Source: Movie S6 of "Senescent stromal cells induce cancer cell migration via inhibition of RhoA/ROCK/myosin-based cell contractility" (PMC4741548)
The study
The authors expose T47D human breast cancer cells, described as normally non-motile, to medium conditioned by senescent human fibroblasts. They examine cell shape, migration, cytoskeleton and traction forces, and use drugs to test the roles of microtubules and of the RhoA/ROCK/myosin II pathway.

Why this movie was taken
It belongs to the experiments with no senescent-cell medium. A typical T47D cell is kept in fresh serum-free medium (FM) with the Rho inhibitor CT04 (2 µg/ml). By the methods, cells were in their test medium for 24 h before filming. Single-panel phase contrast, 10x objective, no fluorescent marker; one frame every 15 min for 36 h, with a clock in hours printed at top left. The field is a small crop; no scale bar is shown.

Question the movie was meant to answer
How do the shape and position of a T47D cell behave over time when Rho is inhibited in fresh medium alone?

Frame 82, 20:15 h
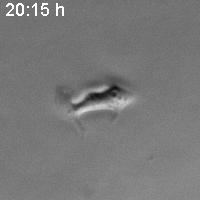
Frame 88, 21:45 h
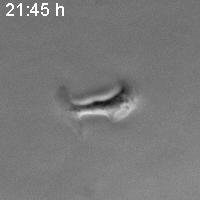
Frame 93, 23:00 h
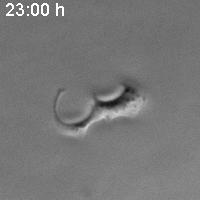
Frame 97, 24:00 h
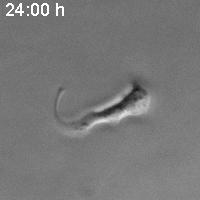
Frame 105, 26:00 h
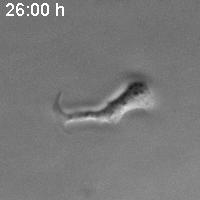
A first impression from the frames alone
The near-circular bay may be dewetting of a thin lamella that leaves its outer margin behind as a C-shaped rim. Seen: at 21:45 this end is a pale, flat fan. By 22:15-22:30 much of that area looks like bare background inside a smooth, near-circular edge, and the thin curved tail lies close to where the fan's outer margin had been. The bay widens to 23:30 and opens at 24:00 when the cusp gives way. The curve covers more than a semicircle, which a simple edge stretched between two anchors would not be expected to hold. Known: C3-type Rho-inactivating toxins cause endothelial cells to open and reseal large round transcellular tunnels, described as cellular dewetting. Inference: under presumed CT04 the thin fan may have opened or peeled back in the same way, so the 'tail' would be a leftover rim rather than a stretched trailing process. The hook at 18:15-18:30, refilled by about 19:30, could be a smaller opening and resealing. The notes treat the bay only as a taut edge behind a body moving sideways. At 15 min per frame the opening itself is not resolved, so ordinary lateral retraction remains a strong alternative.

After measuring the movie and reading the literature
Round bay grows from an existing open notch
In one cancer cell filmed once, a nearly circular gap formed when an already open notch in the cell's edge deepened, with the upper outer rim of a thin flap staying in place as part of a curved tail; no enclosed hole was seen at any frame.

What cannot be settled comes first. The largest step of the opening falls between two frames 15 min apart, there is no membrane or adhesion marker, and the treatment is presumed from file order. This is one event in one cell.

The bay itself is real. After 21:45 a smooth concave edge develops at the left end of the cell. By 22:15 it passes a semicircle, and at 22:30-23:30 it spans about 227-239 degrees with a radius near 17-18 px. A first fit gave up to 268 degrees and was inflated by stray points. At 24:00 the right-hand cusp smooths away.

The history of that end speaks against a hole. From about 19:15 to 21:30 the flat fan already stands as a separate lobe with an open notch between it and the cell body. The bay is that notch made deeper: its edge moves about 19 px south over six frames. No enclosed hole is visible in frames 84-99. A lasting hole would be seen, since one is plain in the Sen CM movie, where it forms when a lamella touches its own tail. A ray scan also finds the bay open, but in that Sen CM movie it did not tell open bays from closed ones, so it adds little. The dark band above the edge at 21:45 is no lost sheet; it matches the fringe along the flank.

Part of the first reader's idea survives. In the upper half of the tail the outer boundary stays within about 4.5 px from 20:15 to 24:15, while the inner boundary recedes by about 13 px. There the tail is the fan's former margin. In the lower half the rim moves outward by about 8-11 px, so the whole C was not left behind unchanged.

The best explanation is ordinary retraction of an open edge beside a margin that stays put, with some outward displacement below. Adhesion and weak contractility are inferred; Fig. 6 plots low traction but also shows faint vinculin after CT04.

Similar bays appear in 2 of 5 other movies, Sen CM and Sen CM+Y27632, and in neither the other CT04 movie nor the round FM cell. They are therefore not tied to CT04. The paper shows concave outlines and curved extensions in Figs 1d and 6 without describing a bay in the passages read. The nearest opened paper reports retained tails in C3-treated monocytes; tunnels in toxin-treated endothelium open within a sheet, which is not shown here.

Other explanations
1. Hole nucleating inside the fan and breaking to the edge (dewetting): about 0.04. For: presumed C3-type Rho inhibitor, round edge, 7 px step at 88-89. Against: 0 enclosed holes in 16 consecutive frames viewed (84-99), notch present hours earlier; a lasting hole is visible at this resolution in S3a. A hole shorter than 15 min is not excluded. 
2. Tail and bay made mainly by body movement and outward displacement of the rim: about 0.11. For: lower rim moves outward, upper edge of body moves south. Against: upper rim nearly fixed. A mixture with the best explanation is likely for the lower half. 
3. Self-contact enclosing a loop, as in S3a frames 8-14: about 0.01; the tail tip does not meet the cusp. 
4. Optical artefact: about 0.02; halo exaggerates edges but the rim displacement is real. 
The argument that an arc over 180 deg rules out a stretched edge is weak (inference): the left wall is a process on the substrate, not a free edge between two points.

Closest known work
Nearest, PMC4848558 (opened in passages): TAT-C3 monocytes grow exceedingly long trailing ends; Rho-deficient macrophages fail to retract lamellae and tails. Same: trailing part kept under Rho loss. Differs: cell type, no circular bay described in passages read. 
PMC5490010 (opened in passages): exoC3 endothelial cells open transcellular tunnels within the sheet. Same: toxin class, round edge. Differs: closed hole, endothelium. 
PMC10959525 (opened in passages): tunnel number and size in ExoC3 HUVECs; same difference. 
PMC4741548 (source): concave bays and curved extensions shown in images. 
PMC10482382 (not opened, abstract only): cables at concave cell fronts. 
Left as new: only the description that an upper fan margin stays put while the bay deepens, in one T47D cell.

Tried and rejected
Arc of 260-268 deg: withdrawn after outlier removal, now 227-239 deg. Thin sheet spanning the notch at frames 86-88: matches the flank fringe. Ray scan as a closed/open test: its S3a control failed to separate open from closed bays, so it is supporting only. The 18:15 hook as a hole: open throughout. Whole C as a fixed relic: rejected, the lower rim moves. Bay-area occupancy: unusable because halo counts as cell. S3a hole as dewetting: starts as a notch visible at frame 1 and is enclosed by contact at frames 12-14. No pixel size, so no micrometre values. Searches found no report of cellular dewetting in epithelial or cancer cells; that is a limited search.

